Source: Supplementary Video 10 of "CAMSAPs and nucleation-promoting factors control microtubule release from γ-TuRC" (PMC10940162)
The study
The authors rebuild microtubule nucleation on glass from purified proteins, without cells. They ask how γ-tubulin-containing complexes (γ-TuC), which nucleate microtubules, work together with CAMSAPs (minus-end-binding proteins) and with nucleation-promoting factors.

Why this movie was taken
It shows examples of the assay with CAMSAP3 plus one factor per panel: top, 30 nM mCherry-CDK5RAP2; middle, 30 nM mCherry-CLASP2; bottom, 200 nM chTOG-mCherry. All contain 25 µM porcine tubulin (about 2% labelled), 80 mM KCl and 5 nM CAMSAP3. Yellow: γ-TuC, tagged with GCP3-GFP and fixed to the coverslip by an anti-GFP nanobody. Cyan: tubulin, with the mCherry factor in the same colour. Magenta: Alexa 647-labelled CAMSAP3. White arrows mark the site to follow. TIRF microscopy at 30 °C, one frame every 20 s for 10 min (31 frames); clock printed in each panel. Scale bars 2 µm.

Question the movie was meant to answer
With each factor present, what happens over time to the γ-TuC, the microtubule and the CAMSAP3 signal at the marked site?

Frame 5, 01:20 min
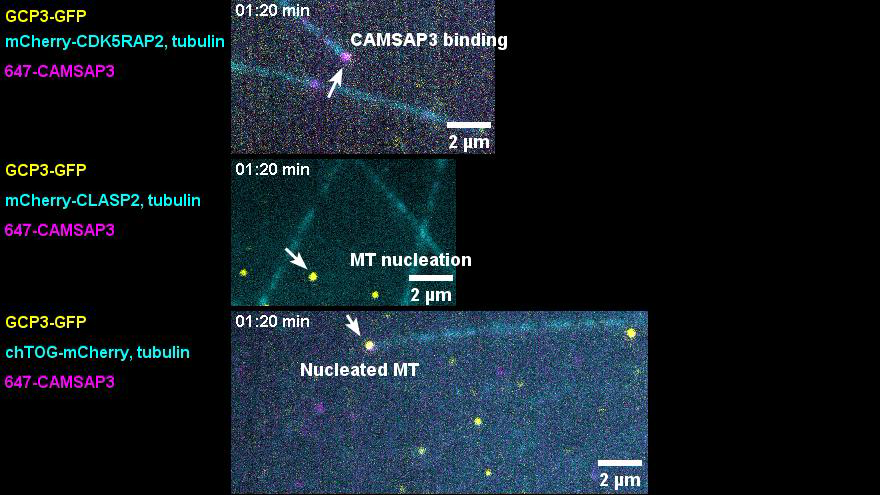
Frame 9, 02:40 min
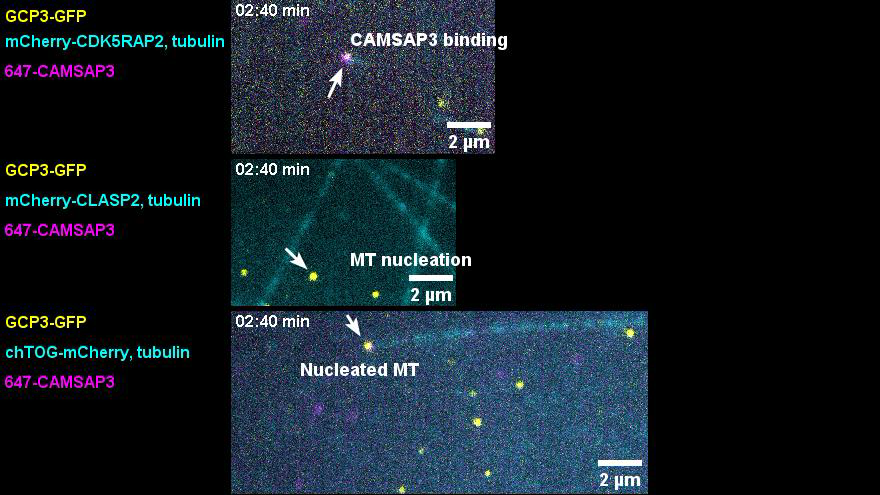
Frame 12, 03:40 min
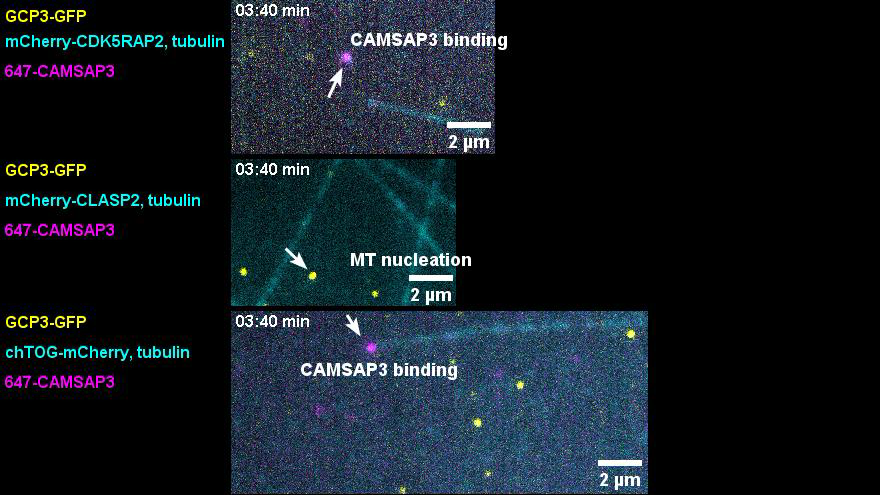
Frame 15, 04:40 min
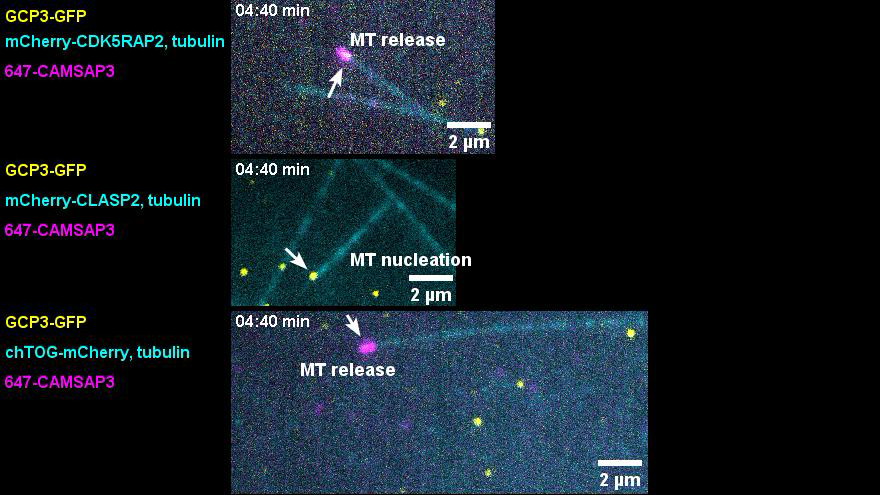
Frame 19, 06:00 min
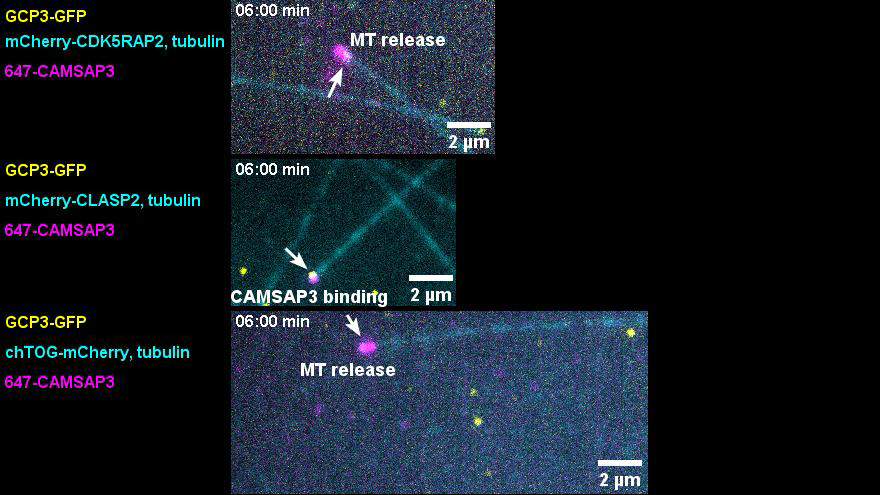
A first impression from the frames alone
CAMSAP3 stays at a γ-TuC site through two losses of visible lattice before any labelled release, and polymer returns there each time. Seen: the long lattice is gone by 02:20 and again by 03:40. A compact CAMSAP3 spot remains both times, with a recurrent weak GCP3 signal, and polymer comes back, after 02:20 in a new direction. Established: CAMSAP3 prefers minus ends and the adjoining lattice to free tubulin. Inference: a sub-resolution stub held by both γ-TuC and CAMSAP3 may survive, so a template could regrow microtubules without repeating the slow nucleation step even before uncoupling. Against this, a neighbouring γ-TuC without clear CAMSAP3 also regrows a microtubule, so repeated nucleation is a real alternative, and CAMSAP3 could be stuck to the γ-TuC or the glass.

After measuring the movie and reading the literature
CAMSAP3 stays put while its microtubule twice disappears
At one of three sites where it could be tested, the end-binding protein CAMSAP3 stayed in place through two brief disappearances of the visible microtubule, which came back within 40 seconds each time; whether an unseen stub survived or a new microtubule formed is untested.

First, what could not be tested. Nothing here shows old tubulin under the CAMSAP3 spot, and the movie has too few events to compare regrowth delays with and without CAMSAP3. The stub is an inference from one site.

A γ-TuC nucleates a microtubule and holds its minus end. CAMSAP3 binds that end, lets it grow and frees the microtubule. What does it do if the microtubule collapses first?

At the marked CDK5RAP2 site the microtubule disappears at frame 8 and at frame 12. The tubulin measure reads 65-76 before, 4.3 at frame 8, 38-55 in frames 9-11, 8.6 at frame 12, then about 33. The first return points a new way and lengthens step by step. CAMSAP3 is kept in 2 of 2 losses: 101, 100, 95 and 116, 130, 119. Integrated over the patch it falls 24% at the first loss and rises at the second, 8936 to 12376. Clipped colours may inflate that rise. Recurrent GCP3 is not confirmed: the same unmixing finds it at 08:00, where the paper's own channel does not.

Retention is not the rule: 1 of 3 testable sites shows it. In Video 11, CAMSAP3 falls 93, 46, 18, 4 at another CDK5RAP2 site and from 58 to 0 in one frame with chTOG. The γ-TuC stays in both, and I saw no regrowth. So CAMSAP3 does not stick to every γ-TuC, and a small coated stub would explain why it stayed here. The authors describe rescue from a CAMSAP3 stretch after γ-TuC loss, and CAMSAP3's D2 region slows depolymerisation.

Much speaks the other way. CDK5RAP2-activated γ-TuCs re-nucleate in about 80% of cases without CAMSAP3, within about 20-25 s in Video 1. A neighbour with little CAMSAP3 regrows on the same schedule. The losing CDK5RAP2 site still had half its CAMSAP3 in its first lattice-free frame, and each gap here is only one frame. Green at the site is among its lowest in both gaps.

Fig. 5c shows this site at four times that skip both gaps, without comment in the text I read. Repeated nucleation and CAMSAP3-based rescue are known. What remains new is CAMSAP3 kept through lattice loss before visible release, seen at one site.

Verdict: the event is real. A surviving stub (about 40%) and re-nucleation with lingering CAMSAP3 (about 38%) are nearly equal. The useful next step is to count, in raw channels, sites that keep or lose CAMSAP3 at catastrophe.

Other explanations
1. Fresh re-nucleation by the CDK5RAP2-activated γ-TuC, with CAMSAP3 slow to unbind: about 38%. For: about 80% re-nucleation with CDK5RAP2 and no CAMSAP3 (Fig. 2f, m = 107). In Video 1 lattice is low at frames 55-58 and back by 59-60, about 20-25 s, and again low at 97-100 and back at 101. The neighbouring microtubule in this panel reads 3, -2, then 26 in frames 7-9, with magenta at its γ-TuC of only 11, 15, 24. Slow unbinding is seen in Video 11. Against: no drop in aperture magenta at frame 8, and a larger patch from frame 12.
2. CAMSAP3 held by glass, γ-TuC, CDK5RAP2 or an aggregate: about 13%. For: magenta is at the site from frame 1, and it is one site. Against: it leaves 2 of 2 other γ-TuCs, one with CDK5RAP2; here the patch later grows and elongates.
3. Filament swung out of the TIRF field: about 8%, mainly the second gap, where it returns on the same side. Against: stepwise lengthening in frames 9-11, short filament at frame 13.
4. Noise or display artefact: about 1% for lattice and CAMSAP3. For GCP3, clipping is a real problem.

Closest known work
Nearest: PMC10940162 (opened; the source). Same event on screen; repeated nucleation from one γ-TuC and rescue from a CAMSAP3 stretch are reported. Left as new: CAMSAP3 retained through lattice loss before visible release, at one site, and the contrast with two sites that lose it.
PMC9998277 (opened by keyword): CAMSAP3 D2 expands lattice and slows depolymerisation to about 1/20. No γ-TuC.
PMC7338055 (opened by keyword): γ-TuRC nucleation needs about 4 tubulin dimers, growth from a seed needs one, so a stub could skip a barrier. No CAMSAP.
PMC9239687 (opened by keyword): CAMSAP2 nucleates without γ-tubulin and CAMSAP3 promotes asters, at 1 uM in the assays I read, against 5 nM here.
PMC9930161 (abstract only): γ-TuRC stays on nucleated microtubules for tens of minutes.

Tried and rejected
First aperture (76,346) missed the site and met label text; redone at (57,346) in a check. First Video 11 CDK5RAP2 aperture fell on the arrow; redone at (179,141) in a check. Neighbour lattice point (130,470) touches the scale bar and was dropped. Yellow unmixing as proof of GCP3 was rejected for clipping. Green at the site as a test for a stub was rejected because GFP and mCherry-CDK5RAP2 share it; what it shows (low at frames 8 and 12) does not favour a stub. The Video 1 interval from frame 72 on was not timed because lattice signal there is near noise. Video 11 chTOG was measured to frame 262 only, then viewed at 280 and 300.

